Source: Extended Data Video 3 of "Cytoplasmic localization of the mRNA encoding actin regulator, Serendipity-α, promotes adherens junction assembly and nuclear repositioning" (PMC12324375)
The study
The authors ask whether the place where sry-α mRNA sits in the cytoplasm matters during cellularization, when plasma membrane furrows grow in around the roughly 6000 nuclei at the embryo surface. They use live imaging, RNA injection, mutants, RNAi and a translation-blocking morpholino.

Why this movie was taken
It is the control for the sry-α morpholino experiment. A living Histone-GFP; Gap43-mCherry embryo was injected with control morpholino; the match to this video rests mainly on file order, and a buffer-injected control (Video 1) was filmed similarly. Single confocal cross-section at the embryo equator, ventral side, one image per minute; Video 3 used Airyscan. Magenta: nuclei (Histone-GFP). Orange line: vitelline membrane, marking the embryo surface; the interior is below. White arrow: from that line to one nucleus. Printed clock 1 to 58 min, with 1 min the start of cellularization. Scale bar 10 µm.

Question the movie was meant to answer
What happens to the shape of the nuclei and to their position relative to the embryo surface over cellularization in a control embryo?

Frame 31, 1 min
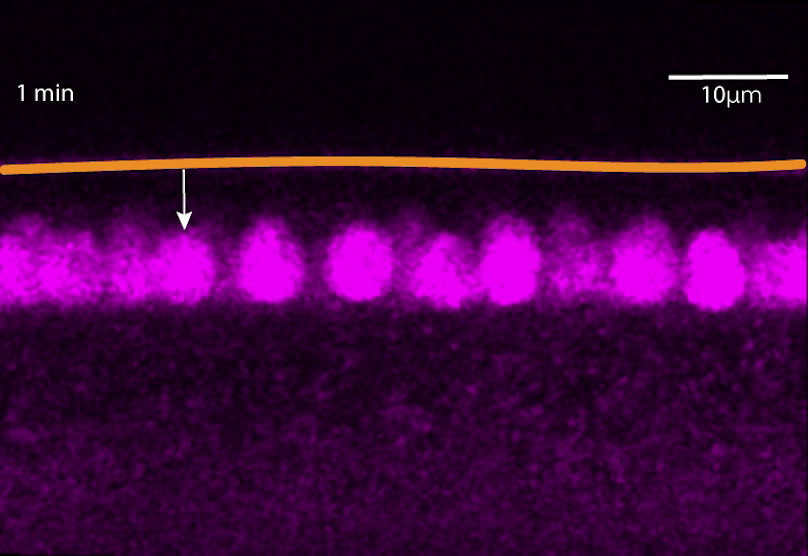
The embryo is a syncytium that has finished its thirteenth nuclear division and is starting to turn itself into an epithelium. About 6000 nuclei sit in one layer of cortical cytoplasm above the yolky interior. From earlier work, apical centrosomes organise microtubules into an inverted basket wrapped around each nucleus, and this basket is needed for nuclei to elongate along the apical-basal axis over the coming hour (PMC12697561). Between nuclei, plasma membrane furrows grow inward, fed by membrane traffic and shaped by F-actin at their tips, where Sry-α helps keep actin organised. The movie's own title card reads Control (RNAi), so this embryo is most likely the buffer-injected one rather than the control-morpholino one. It sets the normal course of nuclear shape and depth against which loss of sry-α by RNAi can be judged. Furrows are not displayed, so Histone-GFP must report through the nuclei alone.

At the start, the nuclei are compact and only slightly taller than wide, roughly 6–7 by 5 µm, as expected soon after mitosis. They form an even row, their apical ends about 5–6 µm beneath the vitelline membrane and their basal ends nearly level, so they are already held at a common depth. The fainter nuclei probably lie partly outside the optical section.

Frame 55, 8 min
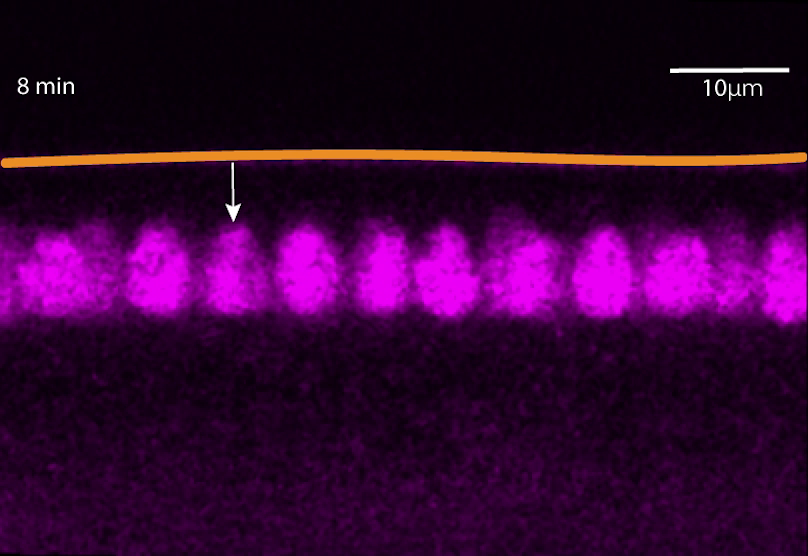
The nuclei have begun to lengthen along the apical-basal axis, because their basal ends move inward about twice as far as their apical ends. Between 1 and 8 min the clearest profiles grow by about 0.6 µm, to a little over 7 µm tall, without widening. Their basal ends settle about 1.5 µm deeper below the vitelline membrane, while their apical ends move inward by roughly 0.7–0.9 µm, so the whole row also settles slightly. The change is gradual, and the row stays level. Several nuclei taper apically, which would suit microtubules organised by the apical centrosomes shaping them, though neither is labelled.

The nuclei also drift along the cortex by about 2–3 µm, all in the same direction, and some fade while others come into view. Nuclei are known to flow along the blastoderm surface during this stage (PMC1794437), though whole-embryo movement may contribute. The arrowed nucleus seems briefly closer to the surface at 3–5 min, but its profile is then faint and overlapped, so this is probably sectioning rather than a real ascent.

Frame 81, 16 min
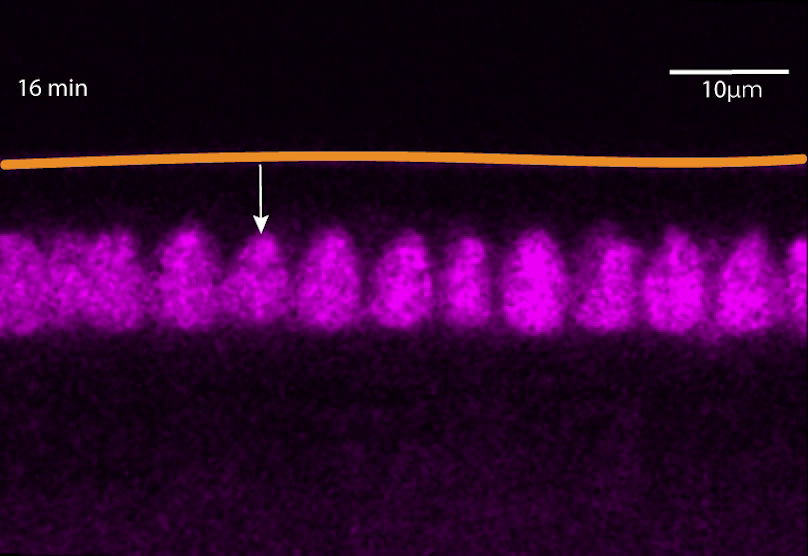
The nuclei keep lengthening, now almost entirely by pushing their basal ends inward. The clearest profiles go from a little over 7 to about 8 µm tall. Their basal ends settle about 1 µm deeper, while their apical ends move in by less than 0.5 µm. Most stay about 5 µm wide, so they are not just being squeezed longer: they are probably also growing, as nuclei do by importing protein in interphase. The slightly dimmer Histone-GFP would suit chromatin spread through a larger volume, but bleaching could look the same.

Many nuclei are now more bell-shaped, narrow apically and broad basally, which strengthens the idea of an apically anchored microtubule basket shaping them. The arrowed nucleus reads nearly 1 µm deeper, but only after 14 min, so that step is uncertain.

The arrowed nucleus and its near neighbours slide more than 2 µm along the cortex, while those farther along move about 1–1.7 µm in the same direction. The unequal shift means that whole-embryo movement alone cannot explain the drift.

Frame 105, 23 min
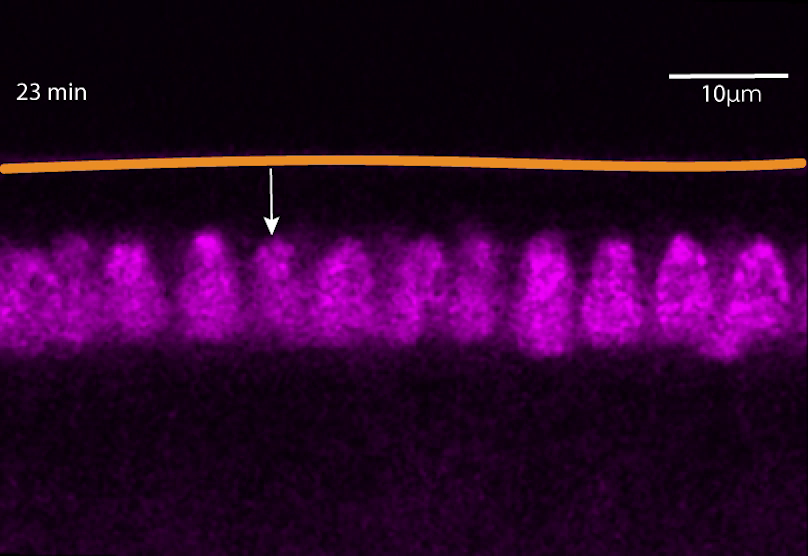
The nuclei keep lengthening by moving their basal ends inward while their apical ends hold their depth. Clear profiles grow from a little over 8 to about 9 µm tall, and one to about 10 µm. Basal ends sink roughly 0.7–1.3 µm, but apical ends change by no more than frame-to-frame flicker, as in the arrowed nucleus, still about 6 µm down. This suits a nucleus tethered apically and drawn out basally, probably by its microtubule basket. Several nuclei now look slightly slimmer, so reshaping may be adding to growth.

The basal ends are also less level: a few reach about 1 µm deeper than neighbours, so nuclei probably elongate at individual rates, although off-plane overlap contributes.

From about 18 min, some nuclei show a brighter Histone-GFP patch at the apical tip. Centromeres and pericentric heterochromatin lie apically in blastoderm nuclei (PMC7021753), so this may be compacting chromatin, though in the arrowed nucleus overlap could mimic it. The onset is uncertain, because earlier nuclei were bright enough to saturate the display and hide such a patch. Unequal drift along the cortex continues, by about 0.5–2 µm.

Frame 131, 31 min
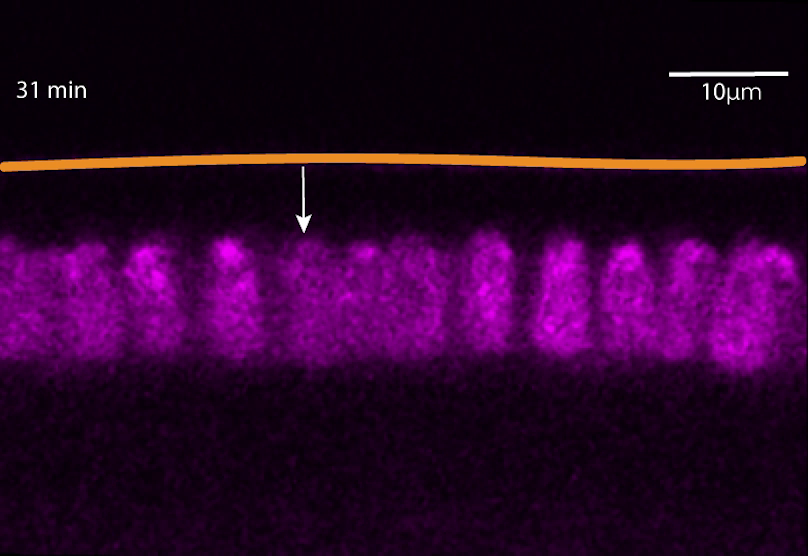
The nuclei go on lengthening basally, and some are changing from bells into straighter columns. Clear profiles are now about 9.5–10 µm tall and a little over 4 µm wide. Most basal ends move in by about 1–1.8 µm, but one of the tallest nuclei, already about 10 µm long, barely advances while shorter neighbours catch up. This supports individual rates of elongation, perhaps approaching a shared limit. Straighter sides could mean that microtubules, or furrows advancing between nuclei, now confine their broad bases, but neither is displayed.

Apical ends stay near their earlier depth. One bright nucleus may settle by about 0.5 µm; the arrowed nucleus's apparent rise from 25 to 30 min reverses by 31 min, and its outline merges with neighbours, so it is a poor guide.

Apical Histone-GFP patches persist in several nuclei as they drift about 1–2.5 µm along the cortex, which favours real chromatin domains over chance overlap and suits apically held heterochromatin.

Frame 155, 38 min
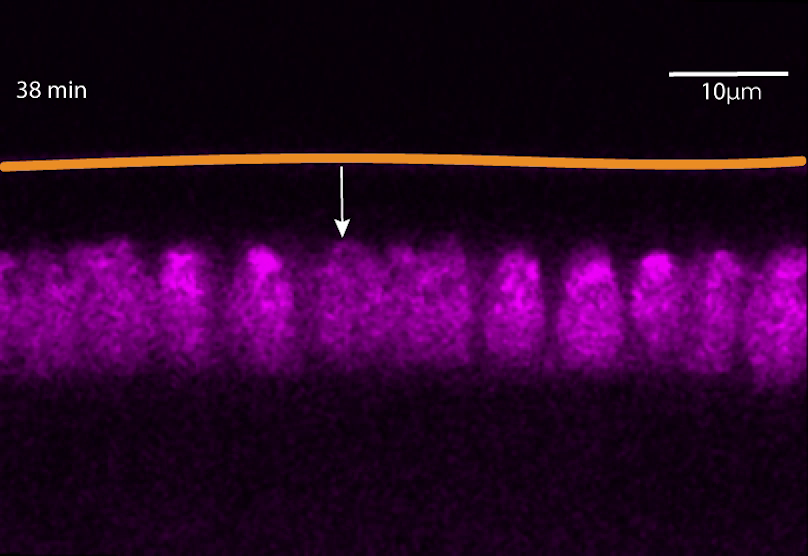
The nuclei have stopped lengthening and are starting to move inward as whole bodies. Clear profiles stay about 9–10 µm tall. Most apical ends move in by about 0.7–0.9 µm, while basal ends advance only about 0.5 µm; the arrowed nucleus reads only about 0.3–0.4 µm deeper. The apical hold inferred earlier may therefore be loosening. From other work, microtubule bundles of the basket begin to lose contact with the centrosomes in mid to late cellularization (PMC12697561), which could release it; alternatively, microtubules and cytoplasm may be carrying nucleus and tether together.

The whole row also slides about 2.5 µm along the cortex, steadily and almost uniformly. Because this drift is more uniform than before, embryo movement or a changed section could contribute to the apparent descent; Histone-GFP also brightens by about a tenth after 31 min, which bleaching cannot explain.

Several nuclei taper apically again, and one base is about 5 µm wide, so the straight columns at 31 min were partly sectioning or temporary, weakening the idea of lateral confinement. Apical Histone-GFP caps stay or become more compact in several nuclei, supporting a lasting polarity of chromatin.

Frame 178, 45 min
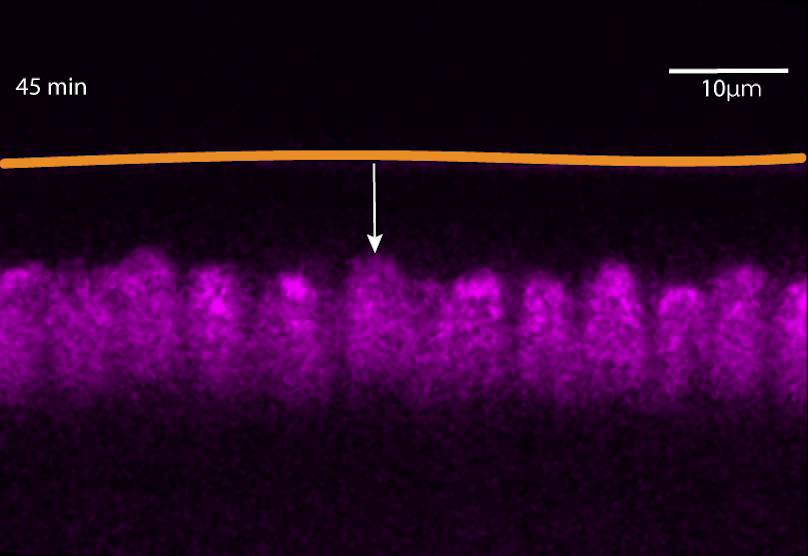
The nuclei are now sinking away from the surface as whole bodies, faster than at any earlier time. The arrowed nucleus settles about 1.5 µm, to roughly 8 µm beneath the vitelline membrane, and several neighbours sink 2–3 µm, mostly steadily after 40 min. Basal ends move in by a similar 2 µm or so. Most profiles stay about 10 µm tall, although one whose apex lags now reaches roughly 11 µm. This sustained descent makes a changed section an unlikely main cause of the inward step at 38 min.

The apical ends have lost their shared level and now differ by up to about 2 µm between neighbours, so each nucleus probably has its own tether or driving force. Furrows normally advance faster late in cellularization, and growing apical cytoplasm or microtubule motors could displace nuclei basally; neither is displayed. In other embryos, nuclei move about 5–8 µm basally around the whole blastoderm during this stage (PMC1794437), so this descent fits ordinary cellularization and needs no special ventral cause.

Bright apical Histone-GFP caps travel inward with their nuclei, so chromatin polarity persists during descent.

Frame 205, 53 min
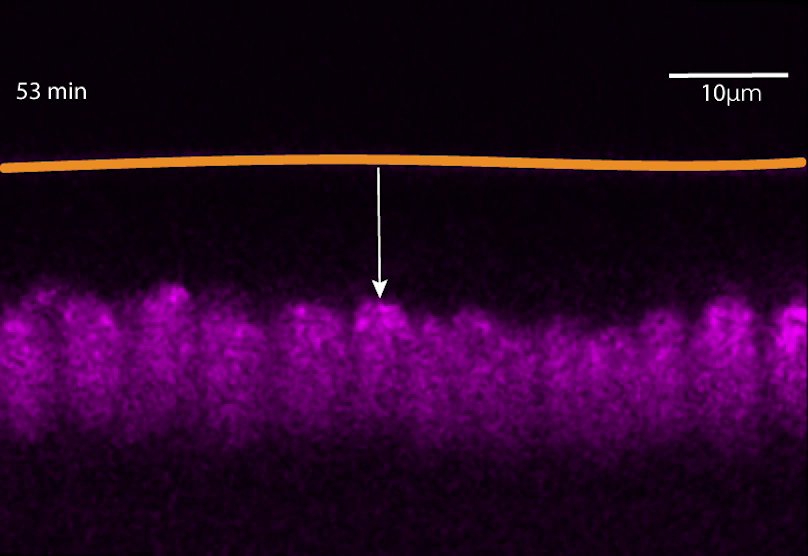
The nuclei continue to sink as whole bodies, and one group is now dropping ahead of the rest. The arrowed nucleus descends fairly steadily by about 3.5 µm, to 11.5–12 µm beneath the vitelline membrane. Basal ends move in by about 3 µm, so nuclear length changes little.

Three or four neighbours reach about 13–14 µm, forming a shallow dip that becomes clear by about 51 min. Nuclei on both sides shift roughly 1 µm toward it. This need not be the ventral furrow starting: between 8 and 31 min one flank had already moved about twice as far as the other, toward the same region, so the row was closing up long before the dip. The vitelline membrane is also nearly flat across the field, so the section probably runs along the head-tail axis. A ventral furrow runs along that axis too, and should lower a long stretch of nuclei rather than a few. The dip more likely shows neighbouring nuclei released or pushed basally at different rates, though early apical constriction in some ventral cells remains possible, since cell outlines are not displayed.

In the dip, profiles blur together and apical Histone-GFP caps fade, perhaps from crowding or out-of-plane movement; some flanking caps fade too, while others persist.

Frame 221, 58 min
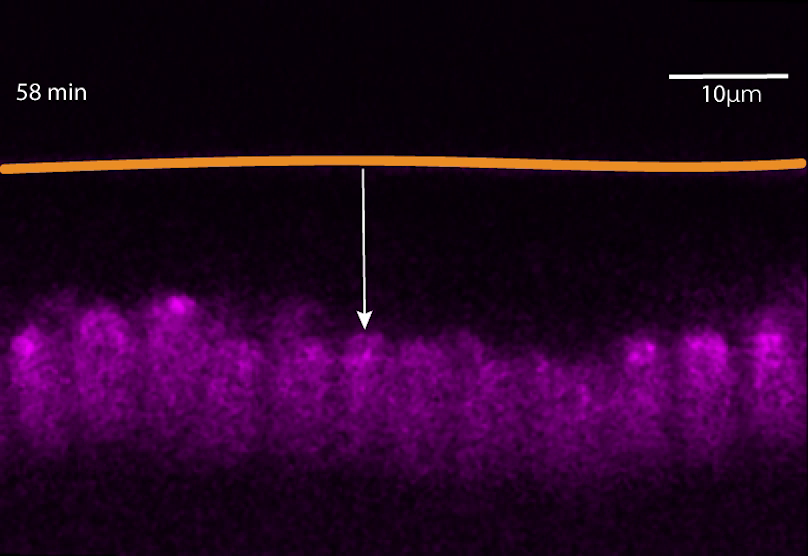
The nuclei keep sinking as whole bodies, and the descent has spread beyond the first dip. The arrowed nucleus drops about 2.5 µm, to roughly 14 µm beneath the vitelline membrane, at much the same pace as before. The dip reaches about 16 µm, and some nuclei beside it fall 2–3 µm, while the tallest on one flank sink only about 1 µm. Lengths stay near 10–11 µm, so this is displacement, not elongation.

The lagging flank shifts up to 1 µm inward and the opposite flank about 2 µm, but the arrowed nucleus moves over 1 µm away from the dip. The convergence is therefore not centred on the dip, as expected if nuclei are redistributing along the surface rather than being drawn into one furrow. Depths now vary by about 5 µm along the row, so each nucleus still seems to descend at its own rate. Early gastrulation may overlap this last part, but nothing displayed shows it.

Apical Histone-GFP caps remain in some flanking nuclei. Overall, this control shows two overlapping phases: nuclei first lengthen from about 7 to 10 µm with apical ends nearly held, then move basally by a further 7 µm or so.

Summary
The syncytial embryo turns its row of cortical nuclei into tall, deeper-lying nuclei as, from earlier work, furrows grow between them. At 1 min Histone-GFP marks compact nuclei nearly 7 µm tall, in a level row 5–6 µm beneath the vitelline membrane. Until about 31 min they lengthen to roughly 10 µm, mainly by extending basally, while their apical ends move inward by only about 1 µm, mostly in the first 8 min. An apical centrosome-microtubule basket, known to be needed for this elongation (PMC12697561), probably shapes and may hold them; growth by nuclear import may add volume. Between 31 and 38 min elongation stops and whole nuclei begin to sink. Descent quickens after 40 min: the arrowed nucleus lies about 8 µm deep at 45 min and 14 µm at 58 min. Neighbours sink unequally, and a dip forms by about 51 min, reaching about 16 µm. Nuclei move basally all around the blastoderm at this stage (PMC1794437), so this is probably part of cellularization; overlap with early gastrulation is possible but not shown. Microtubules, actin and furrows are not displayed, so these causes remain inferred.

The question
In this embryo nuclei elongate from about 7 to 10 µm, becoming slimmer in proportion, and then move away from the surface. The frames at 8, 16 and 31 min show elongation at nearly constant apical depth; those at 45 and 58 min show descent with little further lengthening. The movie answers the question clearly for the overall course, but only partly for exact values: nuclei overlap, drift through one section and blur late on, making the arrowed nucleus unreliable around 31 min. It is one embryo, and its title card names it the RNAi control, not the morpholino control. The morpholino control from the same study also elongates first and then sinks to about 12 µm. In the sry-α RNAi movie, nuclei elongate but their apical ends sink only about 1.5 µm by 45 min, against about 3.5 µm here, and several later lie close to the surface. Elongation and descent are therefore separable. Without furrow signal, the end of cellularization cannot be timed here.

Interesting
1. Nuclei elongate first and sink later, switching between about 31 and 38 min. An apical tether may loosen as basket microtubules leave the centrosomes in mid to late cellularization (PMC12697561), or nucleus and centrosomes may move together. I am fairly sure of the sequence, unsure of the cause. Imaging centrosomes, microtubules and furrow tips together, then depolymerising microtubules before or after 35 min, would test it.

2. Several nuclei carry bright apical Histone-GFP caps from about 18 min or earlier, and some persist through the descent. They could be centromeric heterochromatin, which lies apically in these nuclei (PMC7021753). I am fairly confident the caps are real, less of their identity and onset. HP1 or centromere markers, imaged in three dimensions without saturation, would test it.

3. Neighbouring nuclei lose their common depth by 45 min and form a dip by about 51 min. Nuclei may be released or pushed basally at individual rates; early ventral furrow formation is a weaker alternative, because the section probably runs along the head-tail axis, the row was closing up from 8 min, and the other control also ends uneven. Imaging membrane and myosin, comparing lateral regions, and removing Twist and Snail would test it.

